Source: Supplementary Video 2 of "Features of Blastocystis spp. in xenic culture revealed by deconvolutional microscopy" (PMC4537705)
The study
The authors film living Blastocystis, a unicellular gut parasite, together with its natural microbes. Faeces from irritable bowel syndrome patients and from healthy pigs were cultured for 24-48 h in Jones medium with 10 % horse serum. Sediment was mixed with buffered saline, sealed under a coverslip and kept at 37 °C on a Deltavision Elite deconvolution microscope.

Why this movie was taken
It is one of several time-lapse recordings of the different forms of the organism; the authors identify the object here as an amoebic form. Single panel, greyscale transmitted light; no fluorescent marker is shown. Host and subtype are not stated for this specimen. The caption says the images were taken over 24 h. The methods give one image every 15 min, but the file has 289 frames, which would fit about 5 min per frame, so the interval is uncertain. No clock is printed. Scale bar 15, unit not printed, presumably µm.

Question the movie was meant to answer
How do the shape, surface and contents of a living amoebic form, and its immediate surroundings, change over time in xenic culture, if at all?

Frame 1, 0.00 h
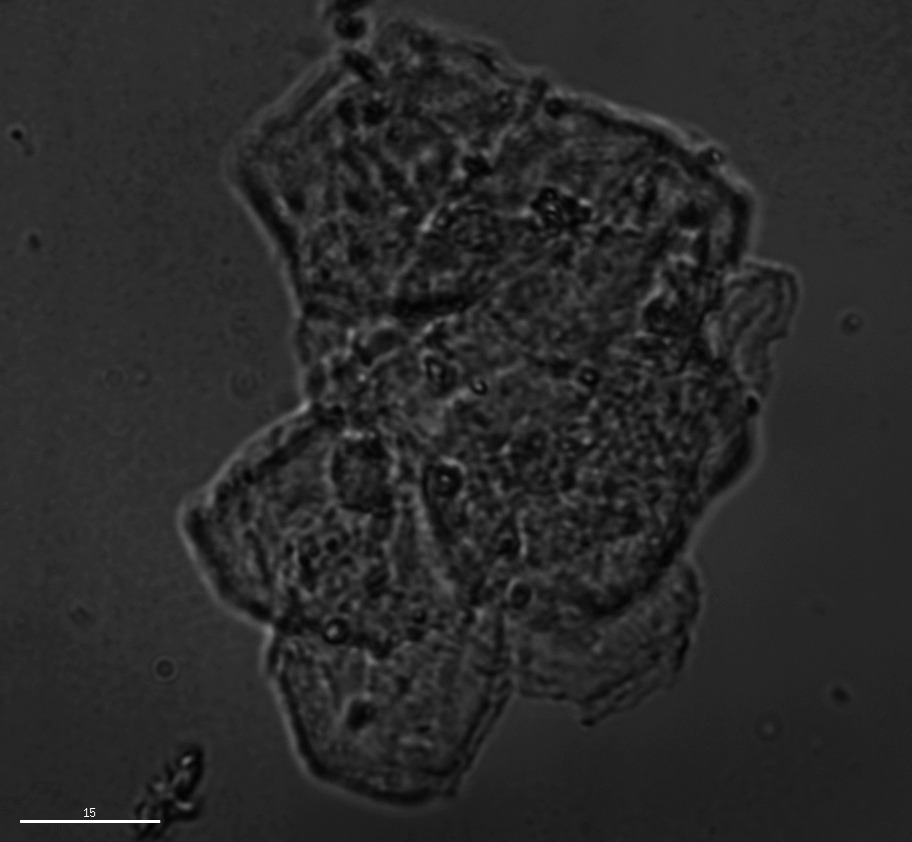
Blastocystis is an anaerobic stramenopile of the gut that takes several forms. In vacuolar cells, a thin rim of cytoplasm holding the nuclei and mitochondrion-related organelles surrounds a large central vacuole. Amoebic forms are described elsewhere as irregular cells with lobes, sometimes containing bacteria, though whether they crawl or feed by engulfment is disputed. In xenic culture the parasite lives among gut bacteria that may serve as food, neighbours or, once a cell dies, scavengers. The recording asks whether this body reshapes its edge, moves its contents or exchanges material with those microbes.

At the start, the presumed amoebic form is a flattened, lobed body roughly 65 by 85 µm, if the bar is in micrometres, which is large for a single Blastocystis cell. Its interior is densely granular, with small round inclusions that could be vesicles, lipid droplets or microbes lying on or in it; unlabelled contrast cannot separate these, and I cannot identify a nucleus or central vacuole with confidence. Straight, angular margins, internal folds and thin overlapping plates also suit a clump of shed squamous cells or debris. Few particles lie in the surrounding fluid. One frame cannot establish viability or motility; coordinated lobe extension or directed internal movement would support a living amoeboid cell.

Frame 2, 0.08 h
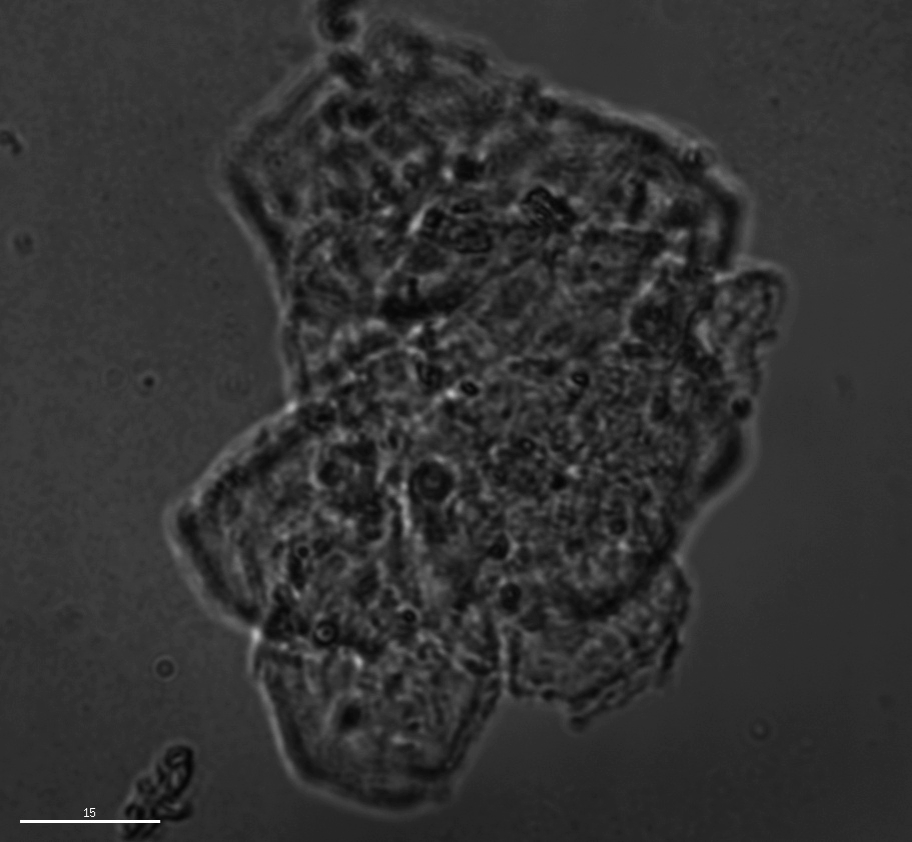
The body shows no sign of crawling or reshaping over this step. Its lobes, folds and side plates all shift together by about 1 to 1.5 µm, and the separate clump lying nearby moves the same way, so this is probably drift of the preparation, not locomotion. An amoeboid cell would be expected to extend one margin while withdrawing another, and here the outline keeps its angular corners and the notch between its upper and lower parts.

The recognisable round inclusions travel with the body and keep their spacing, which argues against cytoplasmic streaming or vesicle transport at this interval. Several look darker, larger or newly outlined, but a change of focal plane would do that, so I cannot claim swelling, fusion or uptake. Small particles in the fluid change position or drop out of view, probably by Brownian motion, drift or focus. Stillness between two frames fits either inert material or a slow or resting cell.

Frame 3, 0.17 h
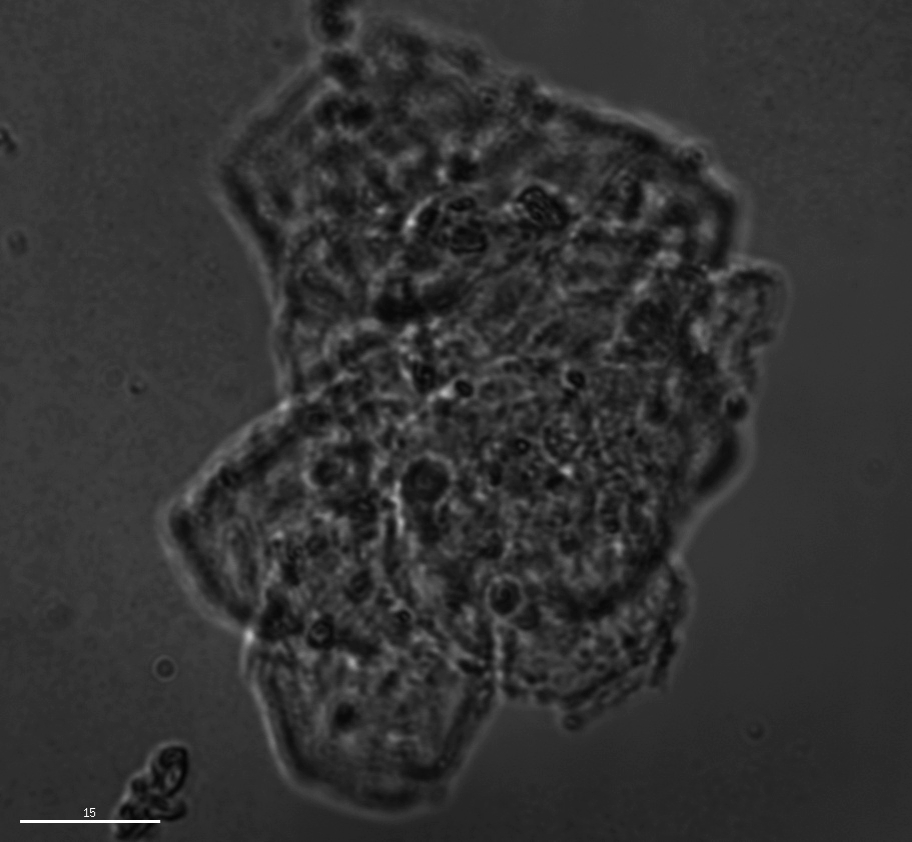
The body still shows no active reshaping. Its lobes, overlapping plates and most inclusions move together by about 0.7 µm, and the nearby clump shifts with them, so continued drift of the preparation explains this better than crawling. The angular corners and the notch are retained, with no new lobe advancing.

One round inclusion near the junction with the lower lobe now appears wider and is ringed by a bright halo. A vacuole taking up water, or a vesicle fusing with a neighbour, could enlarge this way. However, other inclusions lose their sharp centres over the same step and the largest one darkens and blurs, so a change of focal depth is the likelier cause. Their spacing is largely preserved, giving no support for streaming or directed transport.

A small particle in the fluid moves about 1.5 µm, farther than the body, probably by Brownian motion or local flow. I see no engulfment or attachment of microbes, and viability remains unresolved.

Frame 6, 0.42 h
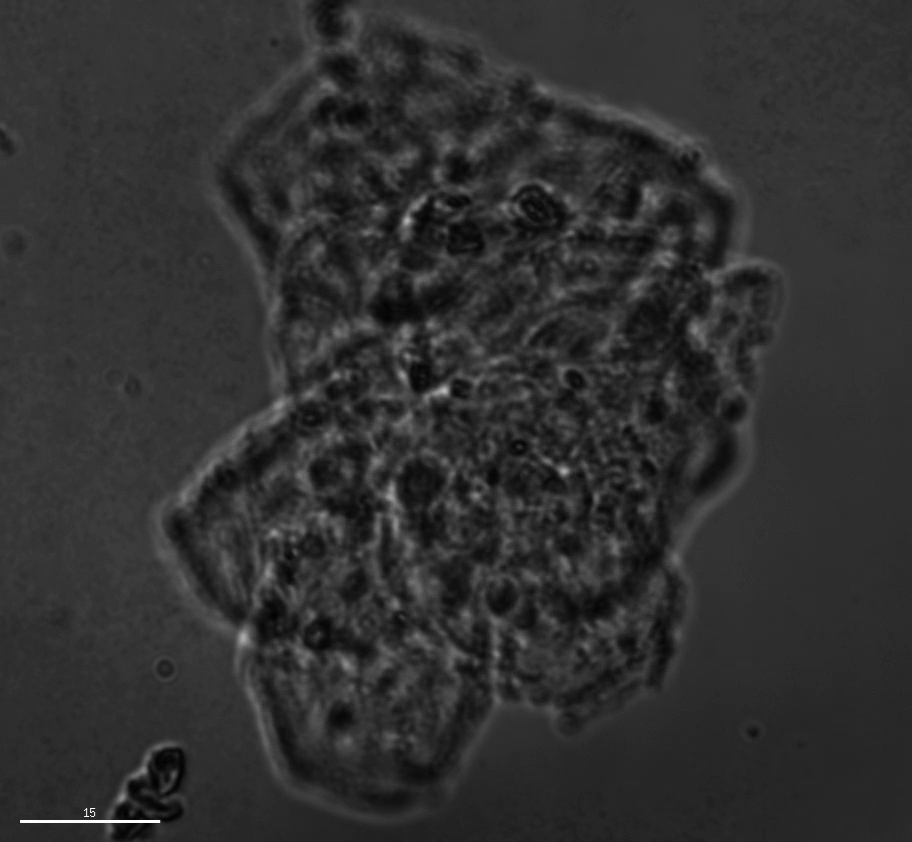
The body still does not crawl, reshape or visibly transport its contents. Over about a quarter of an hour, its lobes, plates and inclusions shift together by roughly 0.5 µm, and the nearby clump keeps pace, so drift of the preparation continues. The corners and notch persist, with no lobe advancing or withdrawing.

The round inclusion near the lower lobe loses much of its bright halo but stays about the same size. That weakens swelling or fusion as explanations for its earlier change and favours a shift in focus. Other inclusions blur while a folded, refractile one in the upper part gains a clearer outline, yet their spacing holds, so streaming is unsupported.

Small particles in the fluid briefly appear and vanish, probably microbes or debris passing through the focal plane; none is seen to enter the body. This stillness fits an inert cell sheet or debris, but a resting or very slow cell remains possible.

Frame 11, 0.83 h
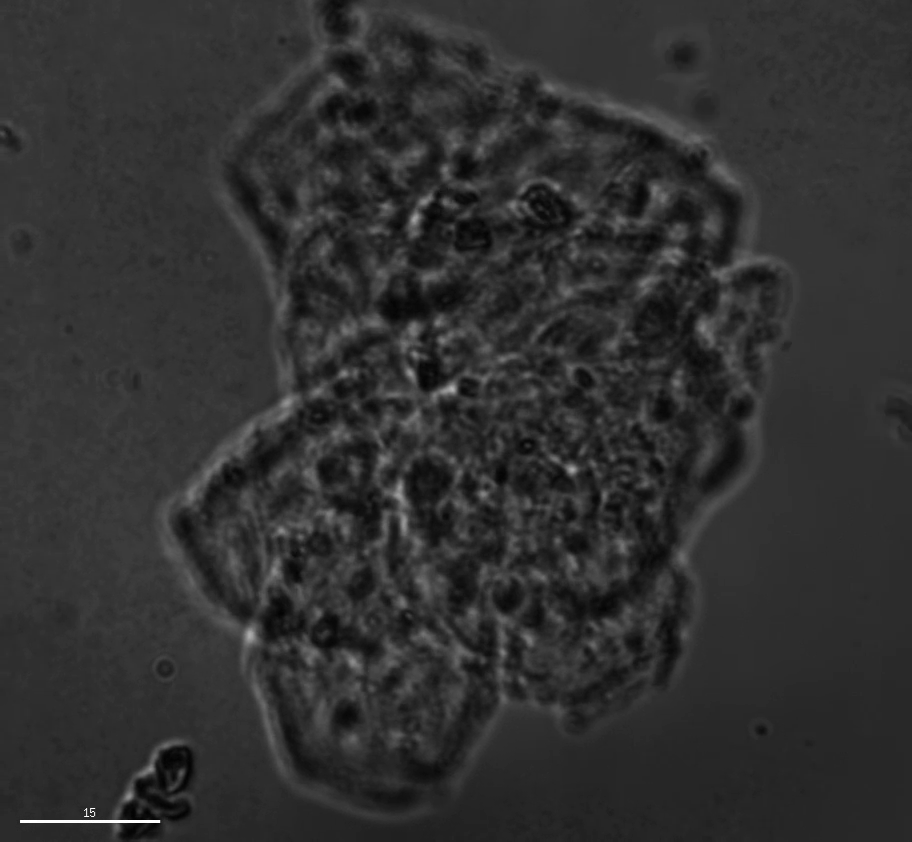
The body remains inert over another 25 minutes: no lobe advances, no margin retracts, and no inclusion moves independently. The whole body shifts by about 0.9 µm, mostly late in the interval. The nearby clump and a small isolated particle beyond the lower lobes make the same move, so they probably all rest on the same glass and the slide or stage has moved beneath the lens.

The folded refractile inclusion, the dark round ones and the fine granules keep their mutual spacing. Nothing here points to streaming, vesicle fusion or a contractile cortex. Rigid contents would suit cornified or dead material, but a dormant cell could look the same.

The fluid is the only part that changes. Blurred particles, probably microbes or debris above or below the focal plane, come and go near the upper margin, and another appears off to one side. One comes close to the edge, but none is seen to stay or to be engulfed.

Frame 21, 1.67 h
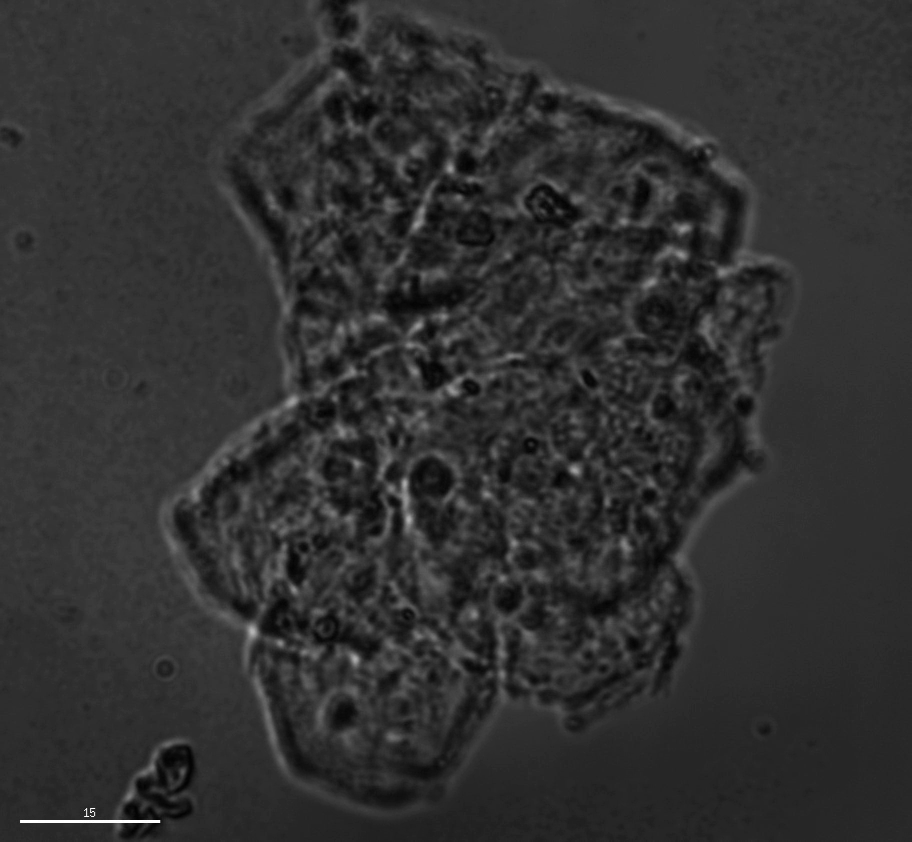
The body still neither crawls nor visibly moves its contents. Over 50 minutes its corners, notch and inclusions hold their places to within about half a micrometre, small enough for residual drift.

Its interior gradually comes into clearer view. A straight seam sharpens across the upper part, another along the junction with the lower part, and two round bodies about 5 µm wide gain outlines. Because distant structures change together, a slow focal shift or slight settling explains this better than new membranes or growing vacuoles. The seams look like edges of overlapping flat plates, which strengthens the case for several stacked squamous cells over one amoeboid cell, although the round bodies cannot be identified as nuclei without a stain.

A small oval inclusion becomes narrow and rod-like, possibly a bacterium tilting or refocusing. By the end, a small particle sits at the side margin, where the edge was smooth about ten minutes earlier. It is probably a microbe or debris arriving from the fluid; one sighting cannot show attachment, and nothing is engulfed.

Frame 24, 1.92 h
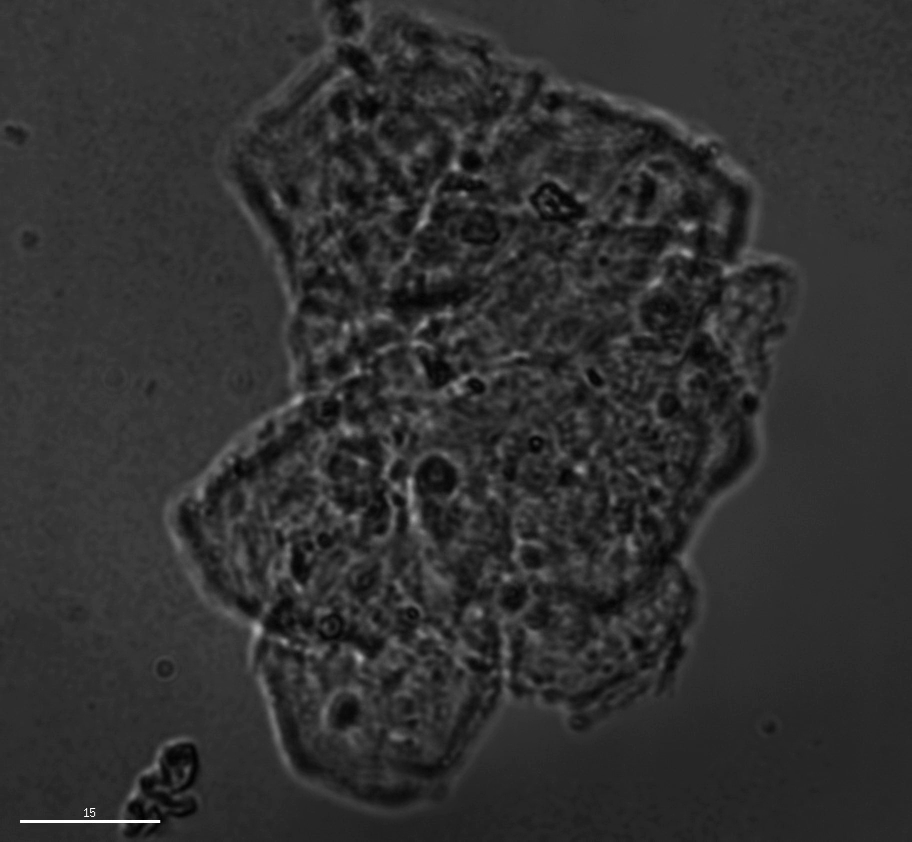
The body still shows no active movement. Its corners, notch, seams and rod-like inclusion keep their relative positions while everything shifts by about 0.5 µm, mostly in the second half of the interval. The nearby clump and the isolated particle beyond the lower lobes shift too, as expected if the slide or stage moves rather than the body crawling.

The particle at the side margin is gone five minutes later, and the edge there is smooth again and stays so. It was therefore probably a microbe or debris touching or passing the edge; no pocket, bulge or new inclusion forms there, so uptake is unsupported. Another small particle shows briefly in the fluid beside the notch, so the surroundings remain mobile while the body does not.

The seams found earlier persist, which fits fixed edges of stacked plates better than transient folds of a living cortex. Small contrast changes in the round inclusions are within focus variation, and viability remains unresolved.

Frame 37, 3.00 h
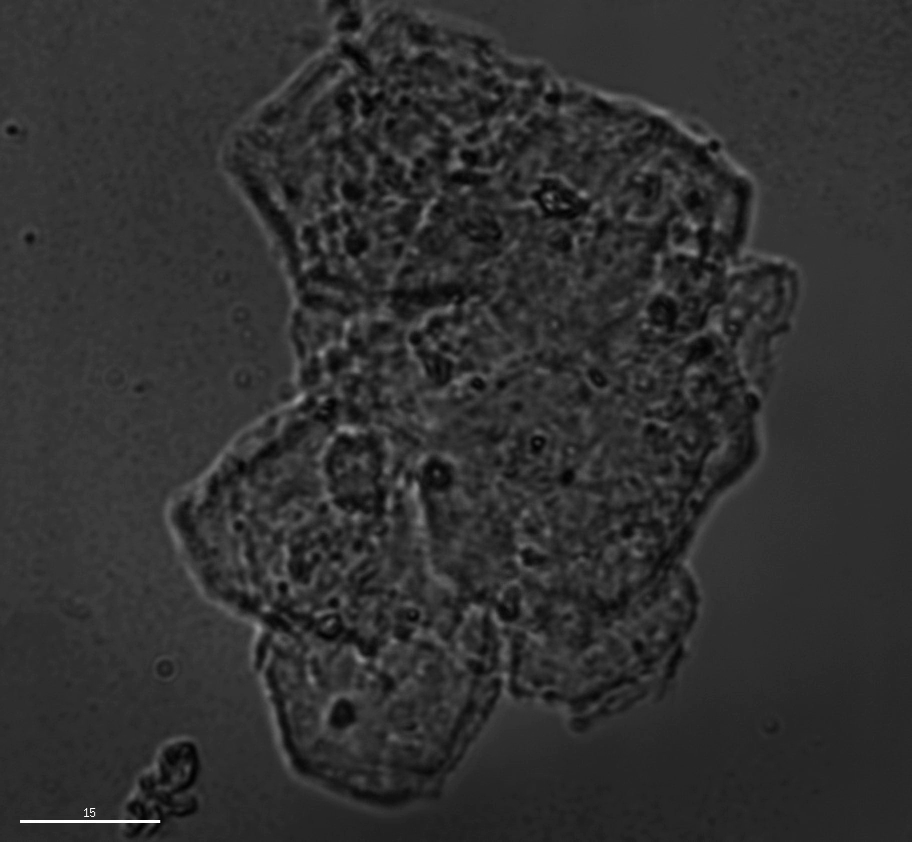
The body still does not crawl or visibly stream, but over about an hour it loosens very slightly: the upper part and the lower lobes end about 0.7 µm farther apart and the two side margins about 0.5 µm, with no single lobe advancing. That suits plates settling or sliding more than a pseudopod, though it is close to the measurement limit.

The dark round inclusion beside the central fold appears to shrink gradually from about 5 to 3.5 µm, as water loss from a vacuole might produce. However, the dark spot in the lowest lobe also narrows, the seams fade, and particles in the surrounding fluid sharpen on one side while the isolated one beyond the lower lobes fades. A slow focal shift or slight settling explains all of this better than shrinkage.

The shift brings out an oval, rimmed body of about 6 by 8 µm in the side lobe. It was already faintly present, so it is not a newly formed vacuole. Its size would suit the nucleus of a squamous epithelial cell, but a vacuole or adherent particle remains possible without a DNA stain. The seams' fading makes their earlier persistence weaker evidence for fixed plate edges than I suggested. No microbe is seen entering.

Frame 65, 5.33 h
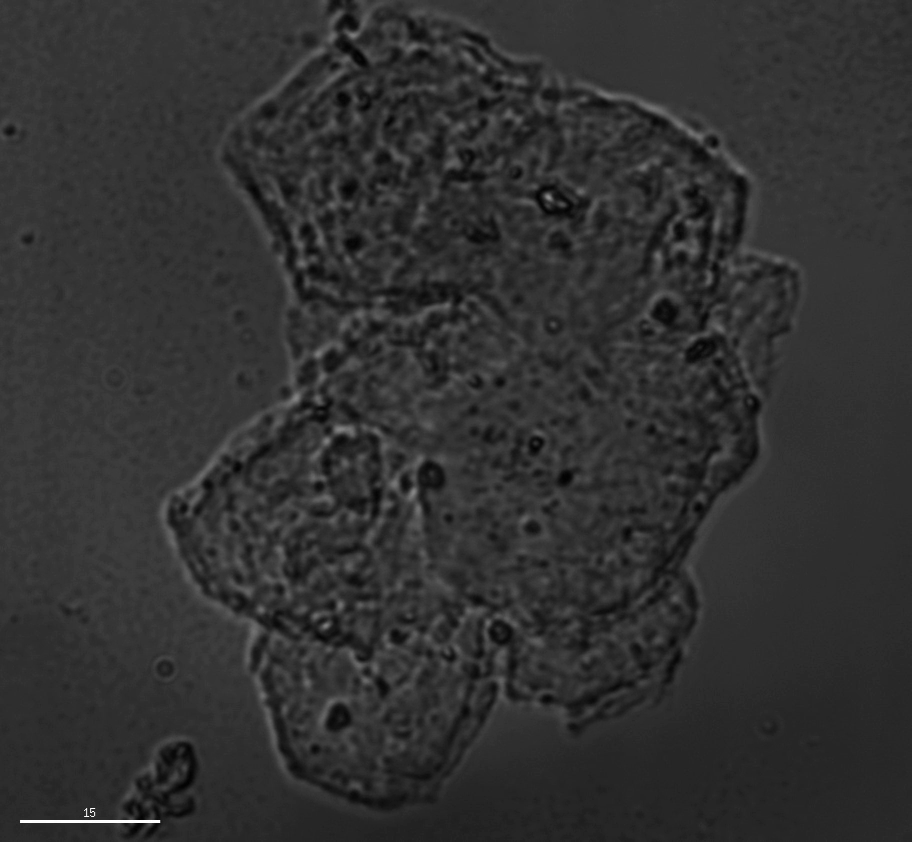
The body still does not crawl or visibly stream, but one inclusion now shifts relative to its surroundings for the first time. At the cleft between the two lower lobes, an elongated inclusion creeps downward, then appears as a ringed sphere by about 4.6 h, ending roughly 3 µm from its start; nearby structures move only about 0.5 µm. It may be a microbe or vesicle rolling or settling in the cleft. Active transport is a weaker explanation because nothing else follows it, and a second object coming into focus could mimic the move.

The body also keeps spreading as a whole. The upper part and the lower lobes part by a further 0.8 µm, and the opposite side margins by about 0.7 µm, while separate particles on the glass keep their spacing. Passive flattening or sliding of stacked plates would act in all directions like this; slow spreading of a live cell is possible, but no leading edge stands out.

The central granules fade while a dark inclusion near the opposite margin sharpens, which suits a focal change better than digestion or lysis. The oval rimmed body persists, consistent with a nucleus but not proof of one. A particle passes through the fluid without being engulfed.

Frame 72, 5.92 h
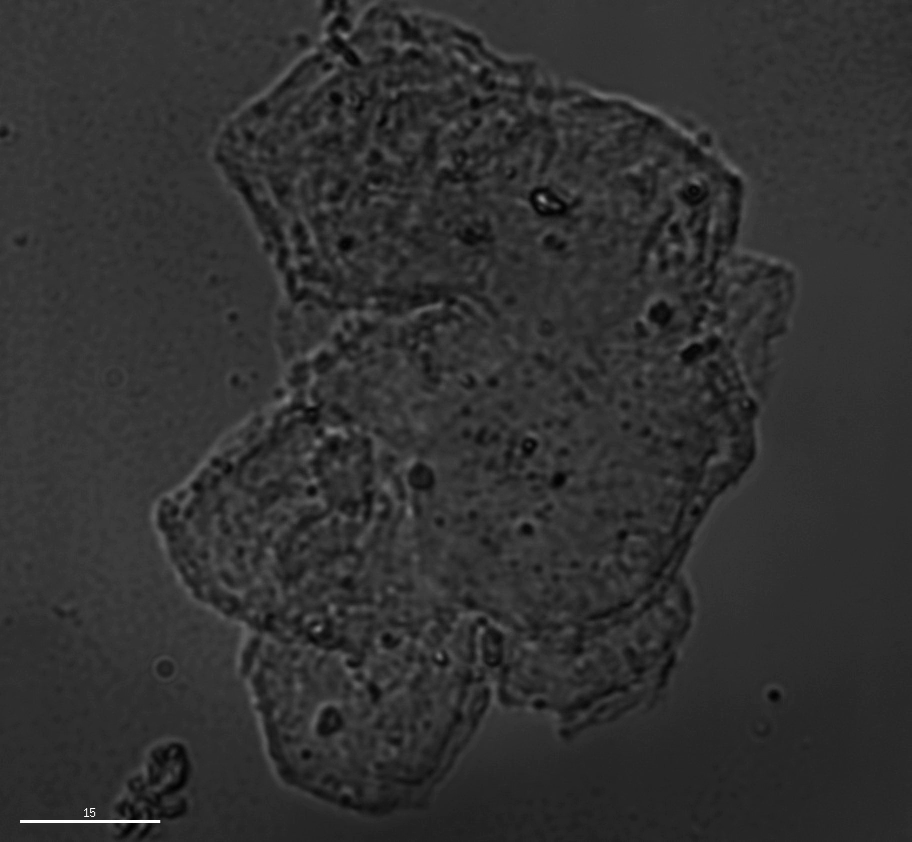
The body takes a small step outward in all directions while the object in the cleft is displaced; there is still no crawling or streaming. For half an hour the body's shape hardly changes. Then, within the last five minutes, its upper part and lower lobes separate by about 0.35 µm and its opposite side margins by as much, although particles on the glass keep their spacing. An even, sudden step suits passive flattening, perhaps as the mount thins, better than a pseudopod.

In the same five minutes the ringed sphere in the cleft between the lower lobes, about 3 µm across, becomes elongated along the cleft, roughly 2 by 4 µm, with its centre about 1.4 µm farther down than drift accounts for. A soft microbe squeezed between the plates would look like this; a rod-shaped one tipping from end-on to flat is an alternative. Either is likelier than a vesicle under transport, because no neighbouring structure moves with it.

Near the opposite upper margin, a ringed inclusion about 2.5 µm wide emerges in the second half. It could be a microbe or a vesicle coming into focus. The oval rimmed body and central sphere lose definition in the final step; thinning or focus could do that, and I would not read it as lysis. Particles appear in the fluid, one of them close to the isolated particle beyond the lower lobes, but none is seen entering the body.

